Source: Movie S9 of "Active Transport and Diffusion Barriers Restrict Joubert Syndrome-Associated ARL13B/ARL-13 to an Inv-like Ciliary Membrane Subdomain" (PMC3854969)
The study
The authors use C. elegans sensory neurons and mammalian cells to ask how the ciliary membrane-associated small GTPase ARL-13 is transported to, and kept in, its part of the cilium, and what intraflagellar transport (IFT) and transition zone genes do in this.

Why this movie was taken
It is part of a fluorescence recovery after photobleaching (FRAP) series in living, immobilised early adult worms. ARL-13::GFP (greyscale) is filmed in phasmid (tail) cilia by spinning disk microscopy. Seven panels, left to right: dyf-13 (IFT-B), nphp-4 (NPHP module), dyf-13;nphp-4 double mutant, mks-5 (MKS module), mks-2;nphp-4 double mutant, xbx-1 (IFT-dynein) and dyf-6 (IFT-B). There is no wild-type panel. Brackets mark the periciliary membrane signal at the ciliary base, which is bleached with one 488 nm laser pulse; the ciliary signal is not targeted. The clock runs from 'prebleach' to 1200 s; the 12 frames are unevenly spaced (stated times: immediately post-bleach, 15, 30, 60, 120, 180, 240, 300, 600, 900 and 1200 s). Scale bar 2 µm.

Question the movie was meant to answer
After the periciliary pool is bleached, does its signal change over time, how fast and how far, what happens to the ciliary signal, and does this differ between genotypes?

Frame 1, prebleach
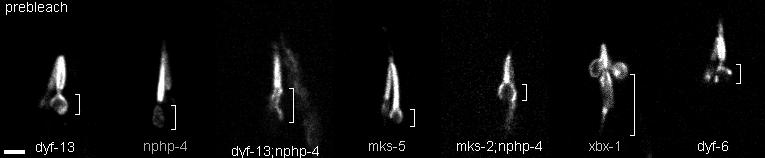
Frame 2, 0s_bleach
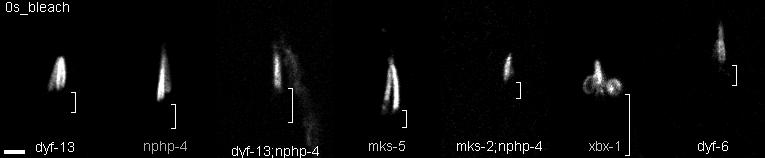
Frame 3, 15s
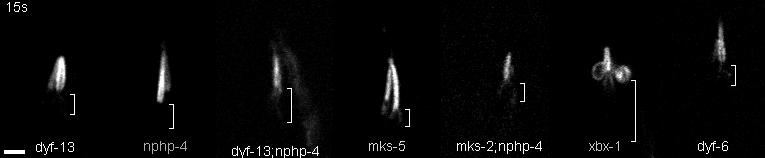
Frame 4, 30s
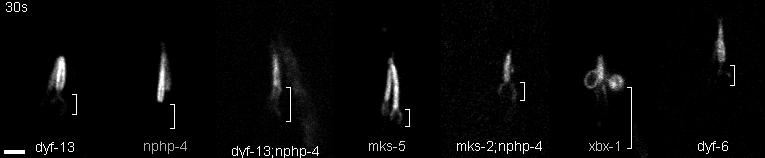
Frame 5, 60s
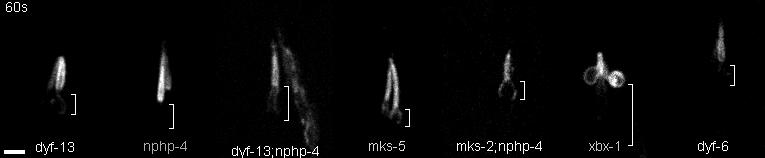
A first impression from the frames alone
Large unbleached ARL-13 swellings hardly refill the adjoining bleached dendrite and deplete unequally. Seen: two round, rimmed ARL-13::GFP compartments, one about 1.7 µm wide, flank the cilium and survive the pulse next to bleached dendritic membrane. Only short, graded streaks return below them in 20 min, about 15% of the nearest micrometre at best. The thinner-rimmed swelling fades steadily to about 30% of post-bleach signal, while the brighter one stays full to 300 s and then falls to about 70%. Established: a lipid-anchored protein in continuous membrane should spread over micrometres much faster than this. Inference: the swellings may be pinched off or joined by a narrow neck, for example nascent ectosomes, glia-engulfed vesicles or a specialised periciliary domain, and each may have its own connection or degradation route. Losing IFT dynein could turn retrograde traffic failure into membrane shedding.

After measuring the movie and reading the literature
Swollen mutant cilia barely refill the bleached dendrite
In worms lacking part of the motor that carries cargo back out of cilia, the two round swellings are probably ballooned cilia, and the bleached dendrite tip next to them regains little ARL-13, as the paper already reports; their apparent unequal fading comes from one animal and coincides with focus and tilt changes.

Untested first: no membrane or transition-zone marker, single-swelling bleach, z-stack series or EM exists for these swellings. What they are and why they exchange slowly is inferred.

Seen, in one xbx-1 animal: two rimmed swellings about 1.8 µm wide flank the spike in all 12 frames and survive the pulse. Refilling is poor. The nearest micrometre of dendrite regains at most about 15%, at 300 s; the next ones about 5% or less.

The reader proposed ectosomes, engulfed vesicles or a narrow neck. A plainer reading, about 70% likely, is that these are ballooned cilia of the two neighbouring phasmid neurons. Figure 3A shows paired hollow bulbs above the transition-zone arrowhead in xbx-1 and in che-3, one image each, and Movie S10 agrees. But the support is 2 of 4 xbx-1 images. In S9 the bulb centres sit level with the narrowing, and in S11 one hollow loop lies below it. A swelling at or below the transition zone therefore remains possible.

The slow exchange is already the authors' result. xbx-1 recovery plateaus at 0.48 after periciliary bleaching (n=6) and 0.19 after ciliary bleaching (n=3). Figure S4A shows low absolute recovery, and S4B prints stills matching this animal. They conclude that the barrier is mostly intact in most IFT mutants (model), while noting that xbx-1 curves fit poorly. In S10 the bleached bulb region stays nearly dark for 20 minutes. The unbleached periciliary box there loses half its signal without visibly refilling the bulb, so that movie is no clean mass balance.

The unequal fading is weak. The right bulb brightens by 44% between 30 and 60 s, which suggests refocusing. Its fall between 300 and 600 s comes exactly when its offset from the left bulb jumps from 1-2 pixels to 8-11. Its final 69% lies within the 45-70% of the other six panels. Against a purely technical cause, the left rim halves while the geometry is stable and ends at 37%, below that range. The right bulb's link to the shaft also dims late, which fits tilt but also a weak connection.

Dynein loss raises vesicle export of another cargo in another neuron, so shedding is not absurd, but nothing here requires it. The core result is in the source paper. What would be new, separate kinetics for each swelling, rests on one animal in one plane. Bleaching one swelling at a time, with z-stacks and a transition-zone marker, would decide it.

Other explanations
1. Specialised periciliary or TZ-level swelling (about 15%). For: bulbs straddle the narrowing in S9; S11 has a hollow loop below it. Against: Fig 3A (xbx-1 and che-3) and S10 place the pair distal to it.
2. Narrow-necked or pinched-off ectosome, or glia-engulfed vesicle (about 10%). For: round, rimmed, slow exchange; right bulb shifts and its link to the shaft dims after 300 s; che-3 raises EV export of GCY-22 to glia in ASER. Against: similar swellings recur in every xbx-1 animal viewed (4 of 4 images), and slow exchange is the population result for the mutant. Not excluded.
3. Immobile ARL-13 in the bulbs (not quantified, can coexist with a barrier). For: the bleached S10 bulb stays dark. Against: faster intraciliary recovery in che-11 and dyf-6, but xbx-1 was not tested.
4. Real unequal depletion (about 20%). For: left rim halves while the geometry is stable and ends at 37%, below the 45-70% of other panels. Against: n=1, one plane, +44% jump on the right, display saturation, late fall simultaneous with tilt.

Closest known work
Nearest: PMC3854969 (source, opened). Same animal, mutant, protein and slow ciliary-PCM exchange; what is left is only the separate time course of each swelling, in one animal.
PMC8492061 (keyword passages opened): che-3 ASER cilium is short, with enlarged, protruding PCMC and more GCY-22 export to glia; different neuron, cargo and no ARL-13 FRAP in the passages seen.
PMC3112216 (keyword passages opened): IFT-dynein mutants have short cilia filled with IFT particles; no membrane FRAP in the passages seen.
PMC3555713 (opened; abstract, same group): ARL-13 at PCM in IFT mutants, transport barrier proposed.
PMC4263411 and PMC7043889: title and abstract openings only.

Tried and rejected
- Automated ring fit for the left swelling: failed at 240 and 1200 s, replaced by rim peak.
- Swelling-to-spike ratio as bleaching correction: spike mask contaminated by swelling edges.
- My own first claim that the bulbs are clearly distal to the TZ in S9: weakened by the midline profile.
- Bridge intensity as proof of continuity: resolution-limited.
- S11 as an exchange test: everything is bleached.
- che-3 rotations S2 and S6: too coarse.
- Searches for a separate report of these bulbs under FRAP: nothing closer.

